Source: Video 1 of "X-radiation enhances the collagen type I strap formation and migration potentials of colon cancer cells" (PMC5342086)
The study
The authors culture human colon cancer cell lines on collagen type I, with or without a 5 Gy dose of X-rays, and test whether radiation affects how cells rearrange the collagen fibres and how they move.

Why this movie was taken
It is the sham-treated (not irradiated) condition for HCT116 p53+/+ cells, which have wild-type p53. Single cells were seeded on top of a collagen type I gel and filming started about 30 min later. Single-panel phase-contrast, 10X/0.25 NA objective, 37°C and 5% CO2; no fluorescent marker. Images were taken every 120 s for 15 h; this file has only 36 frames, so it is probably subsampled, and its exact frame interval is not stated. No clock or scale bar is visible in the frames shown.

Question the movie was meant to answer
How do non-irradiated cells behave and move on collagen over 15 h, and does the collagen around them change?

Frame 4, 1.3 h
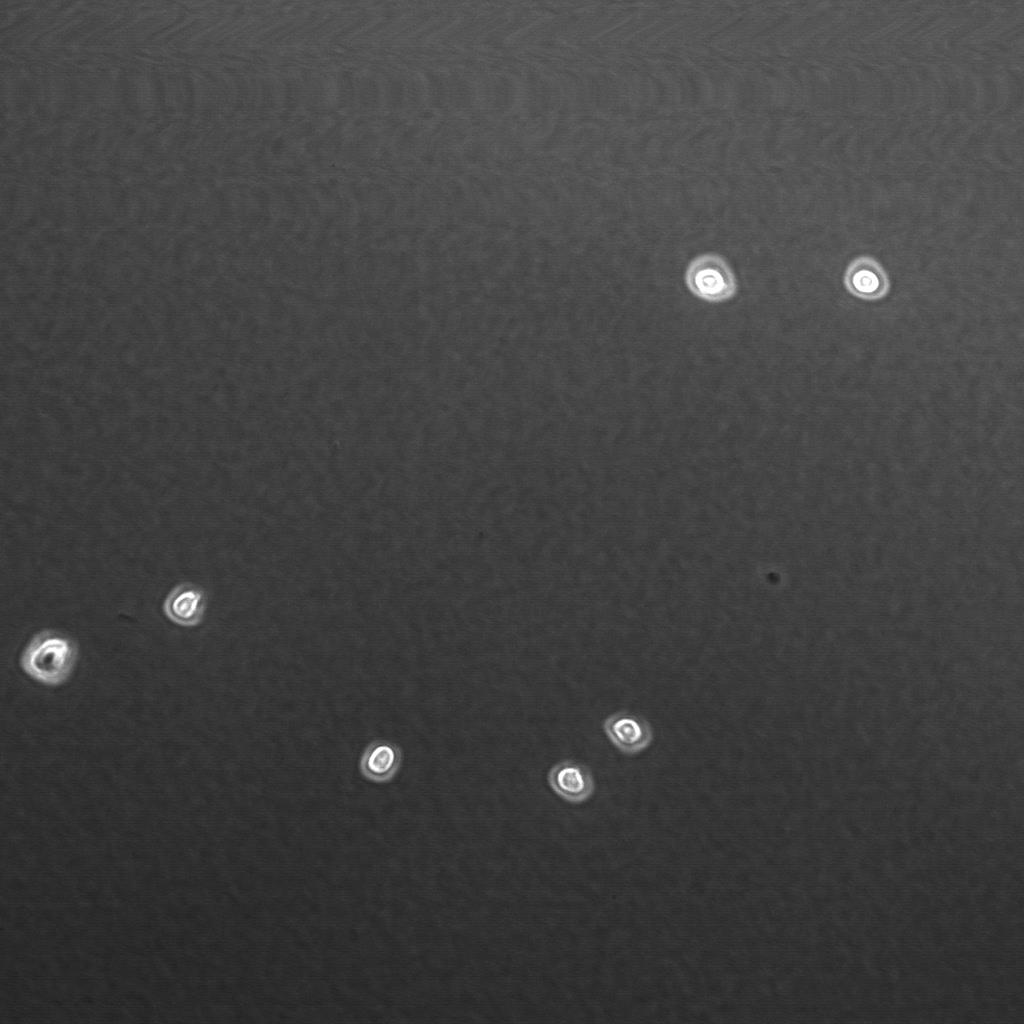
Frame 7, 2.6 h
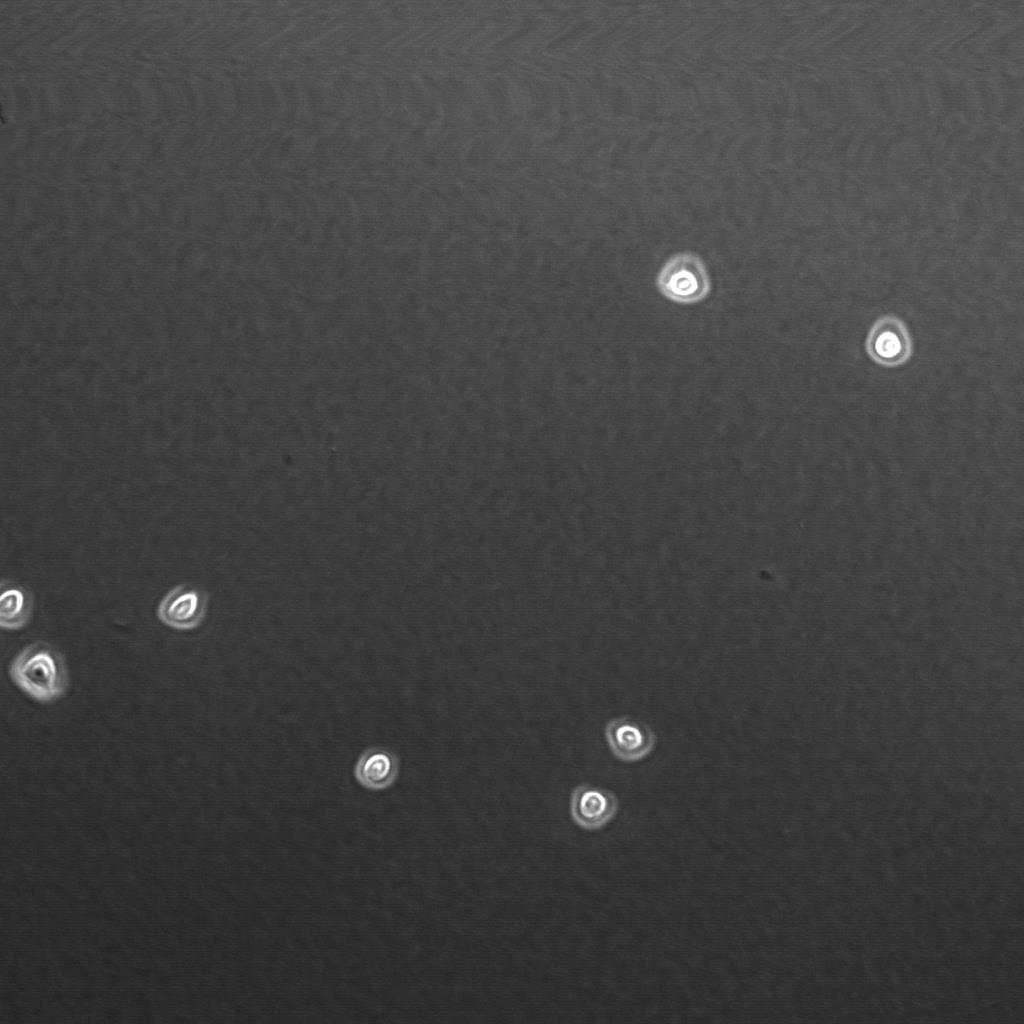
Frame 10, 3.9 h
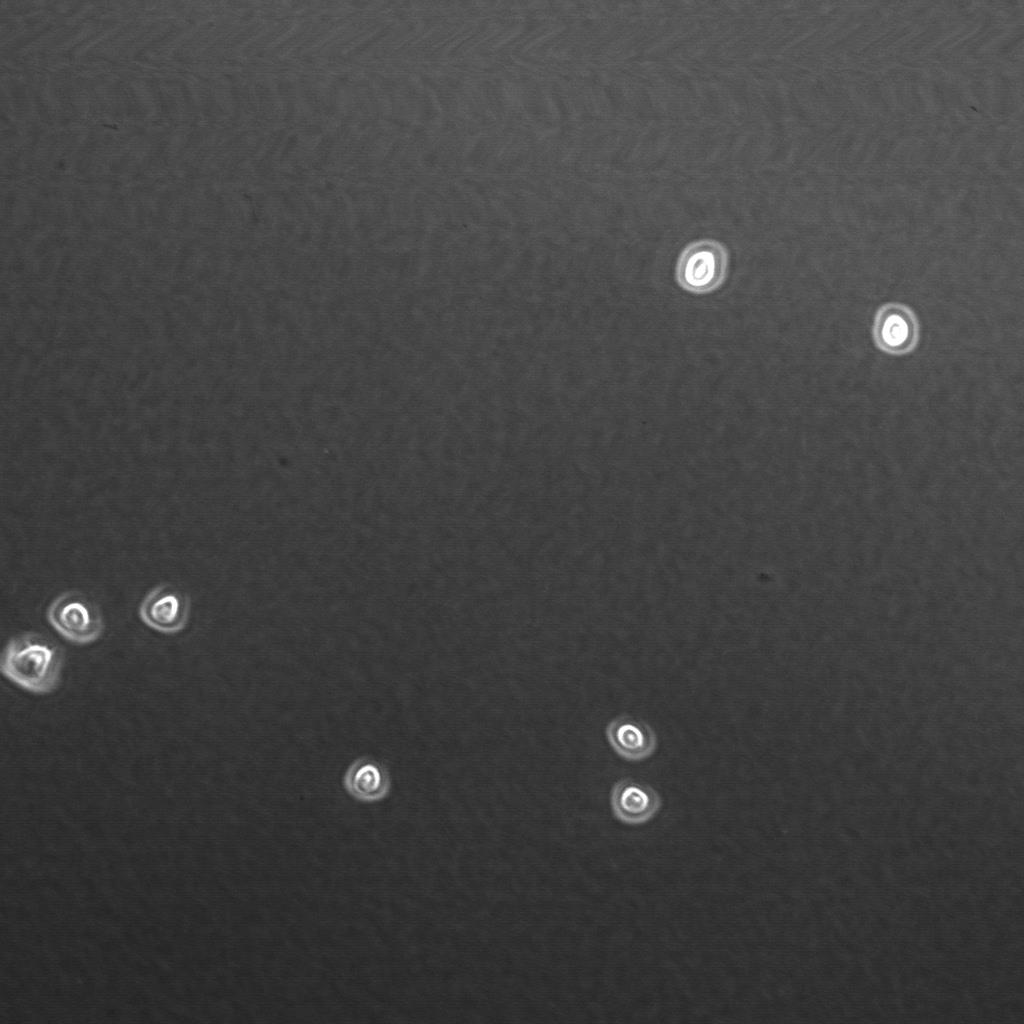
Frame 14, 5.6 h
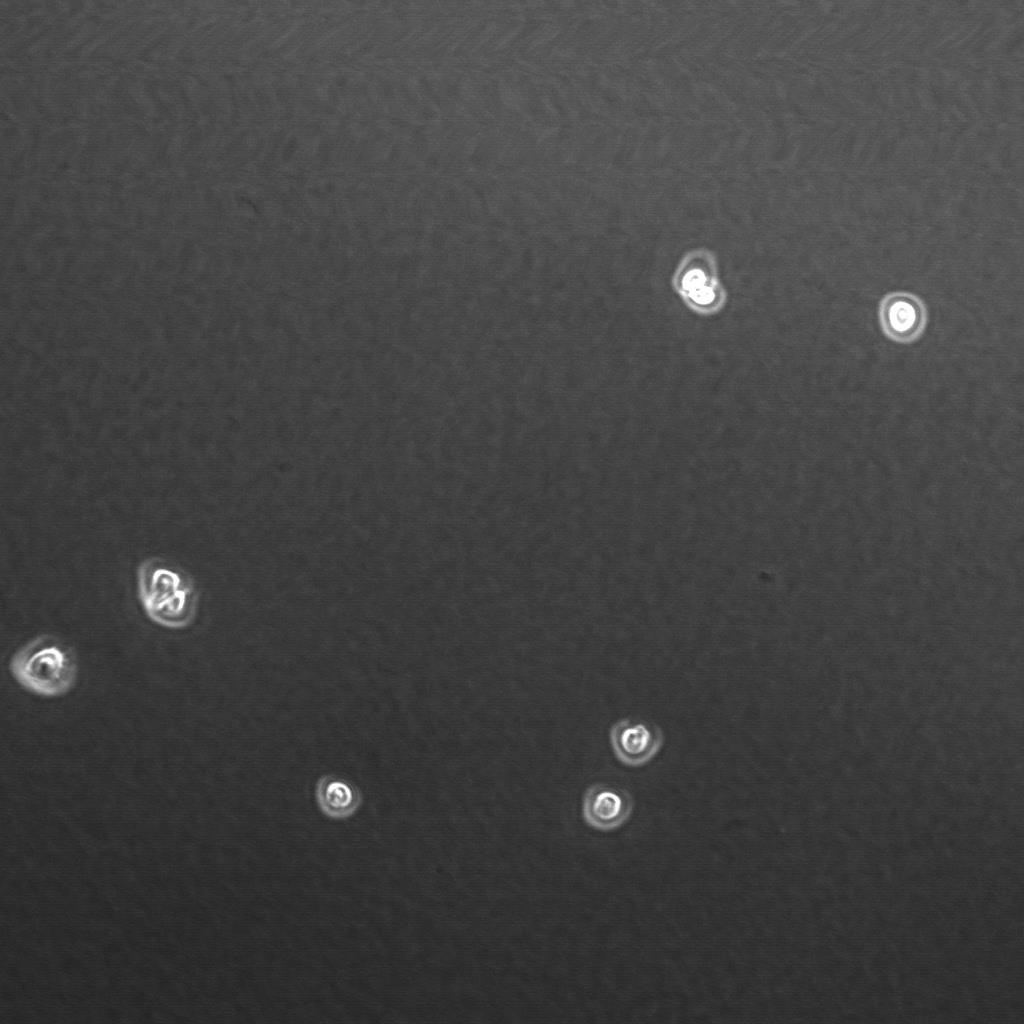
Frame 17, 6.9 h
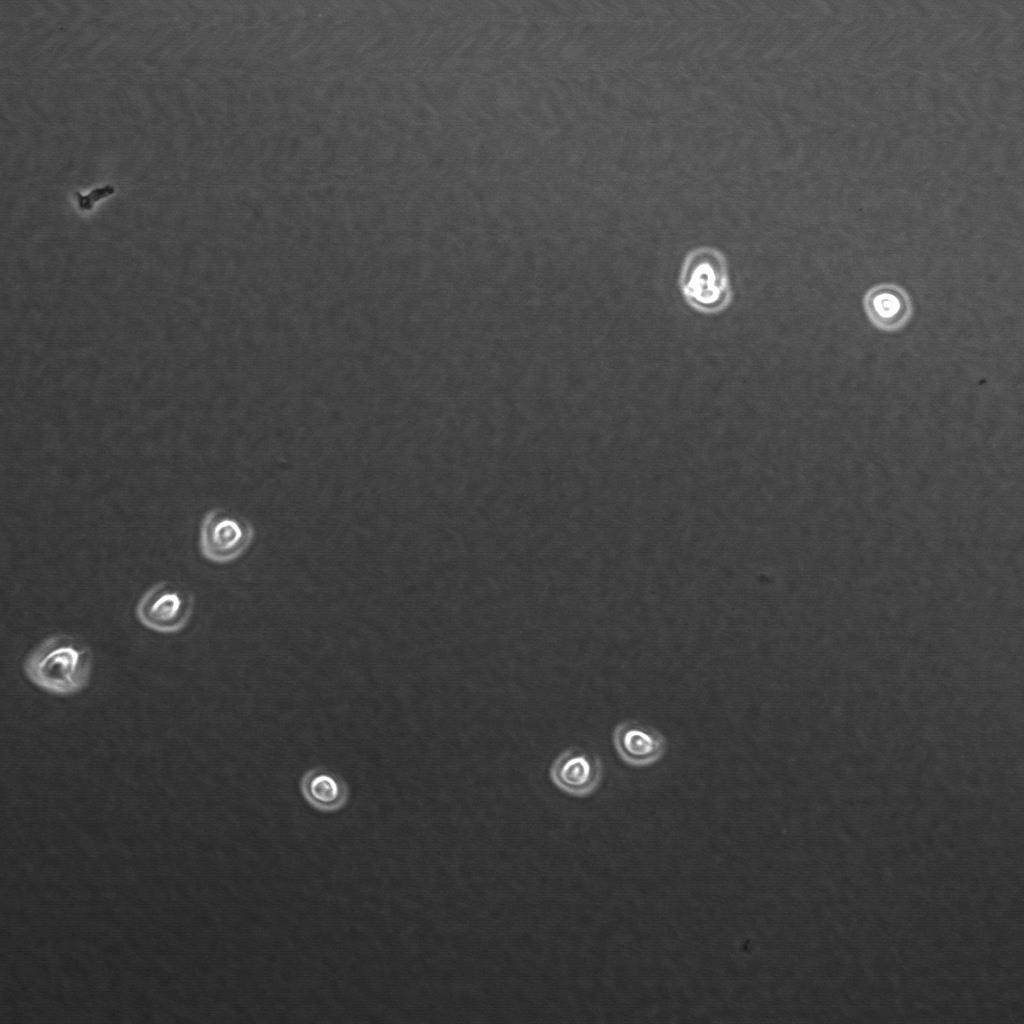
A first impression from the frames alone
One cell orbits an almost stationary neighbour at nearly fixed spacing, then orbits back, for over 13 h. Seen: by eye, from about 1.3 h the centre-to-centre spacing stays within roughly 1.1 to 1.5 body widths. The line joining the cells first swings about 60 to 70 degrees one way (to about 4.3 h), then about 130 degrees back (to about 12.9 h). One cell does most of the travelling and the other acts as a pivot. The earlier notes treated these as separate chance approaches and retreats. Two independent wanderers should let their spacing drift as freely as their angle, as the encounter doublet does after it parts. Inference: a restoring link may hold the radius but leave the angle free. Candidates are a thin membrane or midbody tether below 10X resolution, a weak junction under the halos, or a shared dimple or strained patch of collagen. Chance is possible with one pair.

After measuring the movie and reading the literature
A cell arcs around its neighbour, then back
In one pair of colon cancer cells on a collagen gel, one cell swung about 70 degrees around a slower neighbour and then about 130 degrees back while the gap changed little; nothing visible linked them while they were apart, the arc-like motion lasted about 7 hours rather than 13, and chance is not excluded.

The deciding tests, full-rate tracks of many non-touching pairs and imaging of the gap, cannot be run on this file. What follows concerns one pair in one movie, and its cause is untested.

Two unirradiated HCT116 cells sit near each other on collagen; one barely moves and the other swings beneath it and returns. The first reader saw this correctly in outline. Tracking all 36 frames, I find a spacing of 67 ± 7 px from frame 4, a 69° swing one way and 130° back, and 276 px travelled by the mover against 153 px by its neighbour. By the authors' scale bar the spacing is about 22 µm, with each phase ring about 17 µm wide. Their end-point image also settles that this is Video S1, the sham condition.

The stronger wording does not hold. Motion is orbit-like only from frame 4 to about frame 21, some 7 h, when 5-11% of the mover's squared steps are radial; afterwards 56% are. The spacing shrinks until the outer rings merge.

Is there a pivot? The mover's path is a good circle centred about 28 px from the neighbour. That is weak evidence against a pivot, because no separate cell could sit at that centre. Among sites the path leaves free, none sampled beats the neighbour's position. A partnerless cell in the same field curves almost as neatly, though the mover's path is the most circular of 20.

Could chance do it? Other cells' tracks placed beside this neighbour without overlap stayed this steady in 3-4% of trials, and none also swept 120°; simulated walkers did so in about 1%. The mover's own track, turned at random, does both in 2.0%, or 0.2% beside a random pivot. The pattern is unusual, but was chosen because it looked unusual. It repeats in 0 of 2 comparison pairs: an isolated irradiated pair drifts between 35 and 93 px, and a Video S4 pair goes from 38 to 102 px. Three low-ratio pairs in Video S2 are in a crowded, touching group.

A link is not shown. Gap brightness matches the sum of the halos in frames 3-15 and rises clearly only from frame 27, as the cells close up. Their steps are uncorrelated. They began apart, so a midbody is unlikely. One hint of coupling remains: the neighbour's small moves steady the spacing more than 98.6% of surrogates do, although rotation and mirroring alone give 10%.

The authors report collagen straps that draw cells together, but mark one at another pair. Repeated touching and retreat and turning before contact are known; a non-touching orbit was not found in my searches. I judge chance most likely, narrowly, and matrix coupling second.

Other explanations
Mechanical coupling through strained collagen or a shared dimple (about 27%). For: the paper says straps usually form between two cells and draw them together; the spacing falls slowly; B's position and B's real motion both make the spacing steadier than alternatives, though 10% of rotation/mirror-only surrogates do as well as the real one. Against: no strap seen at this pair, no correlation between steps. || Membrane thread, filopodium or weak junction (about 12%). For: brightness between the cells exceeds the sum of each cell's far-side halo in frames 18 and 24 (+5) and more from frame 27 (+12 to +27, back to +4 at frame 36), consistent with late contact. Against: the excess is -2 to +1 in frames 3-15, during most of the orbit-like phase, and halo merging could produce the late rise. A thread below resolution is not excluded. || Midbody tether between sisters (below 2%): both cells were already separate, 92 px apart, in frame 1 and approached later. || Stage drift, focus or tracking artefact (below 3%): steps of other cells are not shared, spacing is unaffected by drift, and no track swap was seen in the frames inspected.

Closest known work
Nearest opened: PMC4133044 (passages read): endothelial model, also describing Reinhart-King 2008, in which neighbours on compliant gels slow each other and repeatedly touch and separate. Same: neighbours stay near each other through the matrix. New here: arcing at a gap without contact, in one pair only, cause untested. PMC6396918 (passages read): keratocyte pairs turn before touching through substrate strain; same turning without contact, differs in scattering away; no bound orbit found in the passages read. PMC5342086 (source; read): straps between two cells promote approach; no orbit or spacing measurement. PMC2711623 (passages read): cells sense neighbours through strain-stiffening fibrin; orientation rather than orbiting. PMC8298713 (passages read): tests cell attraction against blind migration in collagen and warns about chance encounters; the right kind of test, different cells. PMC2599854 (Reinhart-King 2008): tried, not available. PMC3422298 and PMC9943890 (search abstracts only): short-lived cell contacts and aggregation; rotation of epithelial colonies in contact.

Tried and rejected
Stage drift: steps of other cells do not move together. Midbody tether: the cells start 92 px apart and converge. Visible strap or thread: none in contrast-stretched crops or in the gap intensity before frame 18; the median image of frames 20-36 is dominated by the filter shadow around the cells and says little close to them. No planted control was run for a faint thread, so this absence is weak. Mutual pulling: no step correlation, at about 26 min sampling. The negative spacing-regression slope (-0.32 per frame) was not used as evidence, because any confined or noisy series gives one. B as exact circle centre: rejected, but I withdraw this as an argument against a pivot, since the fitted centre is too close to A's path for a separate cell and B is at a near-optimal allowed site. S2 pairs with low ratios (1-20, 1-27, 20-27) lie in a crowded group and some tracks may swap, so they are not counted as repeats. Not available: 120 s frames of this movie.

